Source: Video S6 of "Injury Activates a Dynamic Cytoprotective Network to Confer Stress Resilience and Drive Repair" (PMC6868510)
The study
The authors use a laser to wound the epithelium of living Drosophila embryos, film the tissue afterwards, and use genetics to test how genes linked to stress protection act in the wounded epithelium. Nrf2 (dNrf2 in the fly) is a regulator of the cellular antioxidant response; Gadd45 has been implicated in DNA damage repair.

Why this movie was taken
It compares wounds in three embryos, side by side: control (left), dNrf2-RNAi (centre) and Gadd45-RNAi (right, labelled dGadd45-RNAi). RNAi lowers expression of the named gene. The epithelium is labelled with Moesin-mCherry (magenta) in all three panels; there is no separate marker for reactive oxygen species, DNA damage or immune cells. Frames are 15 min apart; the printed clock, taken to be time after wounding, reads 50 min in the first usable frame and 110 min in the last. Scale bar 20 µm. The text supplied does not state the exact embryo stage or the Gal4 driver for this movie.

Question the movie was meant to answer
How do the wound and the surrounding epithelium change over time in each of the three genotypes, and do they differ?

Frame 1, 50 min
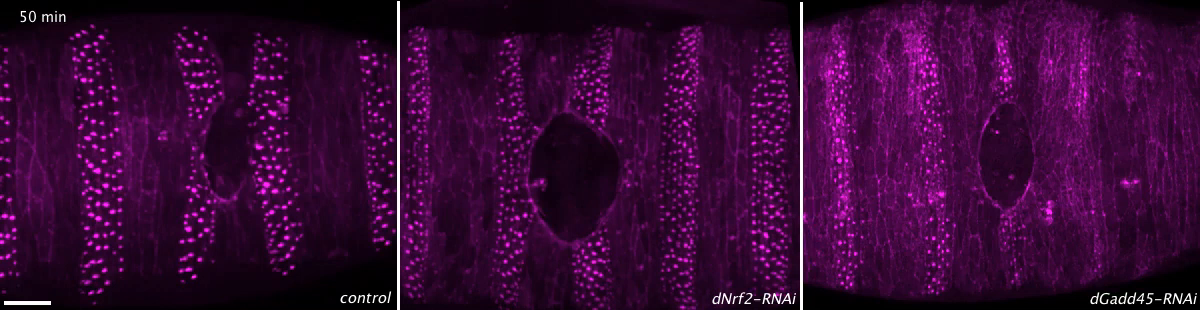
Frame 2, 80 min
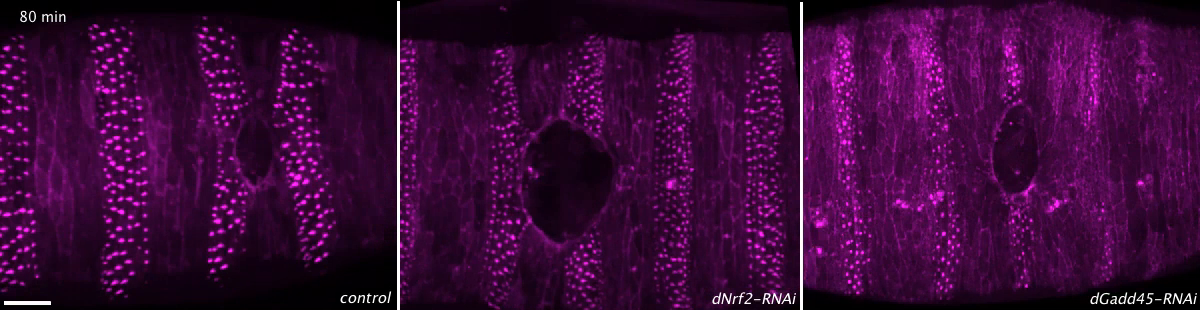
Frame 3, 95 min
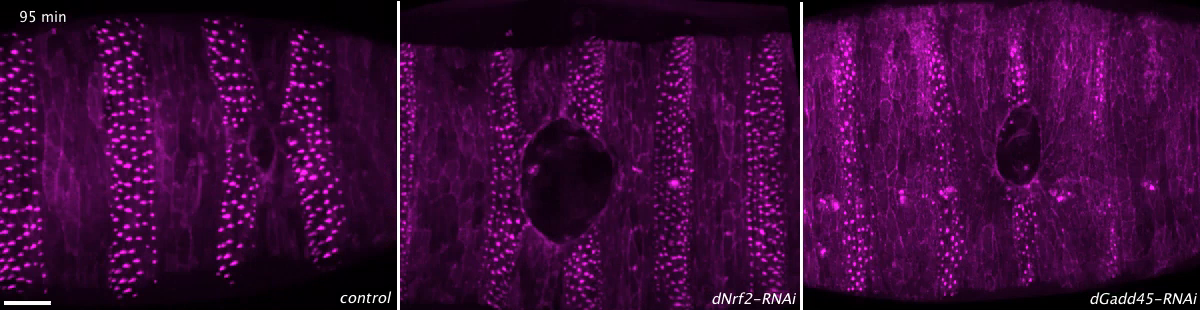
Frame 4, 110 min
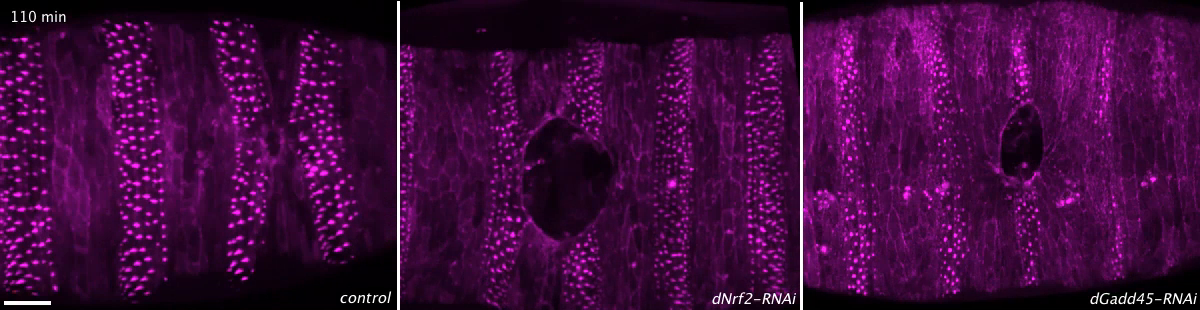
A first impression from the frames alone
Gadd45-RNAi closure slows at about 80 min, when the control sides speed up. Frames, using the noted dimensions: from 50 to 80 min the Gadd45-RNAi gap loses area at a pace not far below the control in absolute terms, then drops to about half that rate. The control narrows about 5 µm in the first 30 min and about 9 µm in the next 30 min, so its sides speed up as its actin-rich pole tapers. Inference: Gadd45-RNAi cells may manage early contraction but fail in a later phase such as knitting, stretching or intercalation, which would differ in kind from the dNrf2-RNAi stall. Only four time points and one embryo support this.

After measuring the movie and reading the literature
One Gadd45-knockdown wound slows late; group average does not
In the single filmed fly embryo with reduced Gadd45, wound closure drops to about half speed after the 80-minute frame while the one control beside it speeds up, but the paper's plotted averages (n > 20) for Gadd45-knockdown wounds show no such late slowing.

Wounds in the embryonic fly epidermis are drawn shut by an actin cable at the edge, helped by stretching and neighbour exchange in the cells behind it (PMC3994776). The first reader saw the Gadd45-RNAi wound lose area at half pace after 80 min while the control's sides sped up, and proposed a late-phase defect.

First, the limits. The phase claim needs replicate embryos, dense sampling and a junction marker; none exists in this movie. The one group-level test available, the paper's own curves, came out against it.

The observation holds in 1 of 1 Gadd45-RNAi embryo. Area loss falls from about 7.2 to 3.2-3.5 µm²/min and equivalent diameter from about 0.16 to 0.08 µm/min, in 80 of 80 jittered traces, so it is not a perimeter effect. The loss is mainly in width. The one control beside it goes from 0.24-0.29 to 0.38-0.40 µm/min in diameter, though its area rate does not rise. Background strain explains about 0.3 of a 3 µm width shortfall in Gadd45-RNAi; the control tissue deforms more, which weakens the side-by-side comparison. Control acceleration is clear in one of two other control wounds measured by hand and noisy in the other.

The interpretation fails against Figure 5. First and last frames match by eye the panels labelled 60 and 120 min post-wounding. For n > 20, Gadd45-RNAi slopes read off 5J are 0.25, 0.34 and 0.38 µm/min for 10-55, 55-85 and 85-115 min; 5N gives 0.30, 0.41, 0.45. Neither falls late, and the deficit against control (0.41, 0.55, 0.50) narrows. The control mean does not accelerate after 85 min either. Against my reading, the authors' test finds no difference until 70 min, and early symbols are partly hidden. The filmed wound follows the mean until about 90 min and then lags by about one error bar, so it is plausibly one slow individual.

The contrast with dNrf2-RNAi also fails: the two mean curves almost overlap in 5N, and the filmed dNrf2 embryo is the one far from its mean.

The cause of this embryo's slowing is untested. The authors report cable loss by 120 min, which could produce it; cable intensity was not measured here. A width-specific stall is the only part not in the paper, and it rests on four frames of one embryo. The delay itself is already published there.

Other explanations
1) Late loss of the actin cable in this embryo (reported by the authors for 120 min pw): fits the timing; a rim is still traceable at the last frame but its intensity was not measured. About 17%, and compatible with the best explanation. 2) Specific failure of a late knitting, stretching or intercalation phase: predicts a late slope drop in the mean, which Figs 5J and 5N do not show; the gap is still about 18 x 33 µm, too wide for edges to be knitting (inference). About 8%. 3) Clock or missing-frame error: would weaken the drop; about 5%. 4) Perimeter geometry: excluded by the diameter rate. 5) Tissue strain or drift: about 0.3 µm of about 3 µm. 6) Difference in kind from dNrf2-RNAi: contradicted by the group data, since the two curves nearly overlap in Fig. 5N (slopes 0.38-0.42 vs 0.30-0.45 µm/min); the filmed dNrf2 wound hardly moves (length 55 to 53 µm) while the 5N mean falls from about 47 to 23 µm between 60 and 120 min pw, so that embryo is unusually severe.

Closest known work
Nearest: PMC6868510 (source; passages and Figure 5 opened): same genotype and apparently the same embryo, delayed closure plotted for n > 20, cable lost by 120 min pw; its means show no late slowing. Left as new: only the width-first stall of one embryo. PMC3994776 (Razzell 2014, passages opened): wild-type embryo wounds close by cable contraction plus stretching and intercalation of cells anterior-posterior to the wound; no Gadd45 in the passages read. PMC8214761 (passages opened): Gadd45 and Nrf2 protect Drosophila renal tubules; no wound-closure kinetics in the passages read. PMC3820245 (not opened, abstract only): Xenopus embryonic wounds close in two phases; different animal and pathway.

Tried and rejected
Watershed and global-threshold segmentation leaked into dark tissue beside the control and Gadd45 wounds and were replaced by constrained rim tracing. Ridge tracing was unstable on the dNrf2 wound (area SD up to 177 µm²), so inner-edge values are used there. Perimeter geometry, background strain and repeated frames were tested and do not explain the slowing. Measurements against the wider reading 'controls accelerate late': Fig. 5J control means run at 0.41, 0.55, 0.50 µm/min with no rise after 85 min, the filmed control's area rate does not rise, and mmc8 is noisy. Searches for a published Gadd45 late-phase wound defect returned no such paper besides the source.

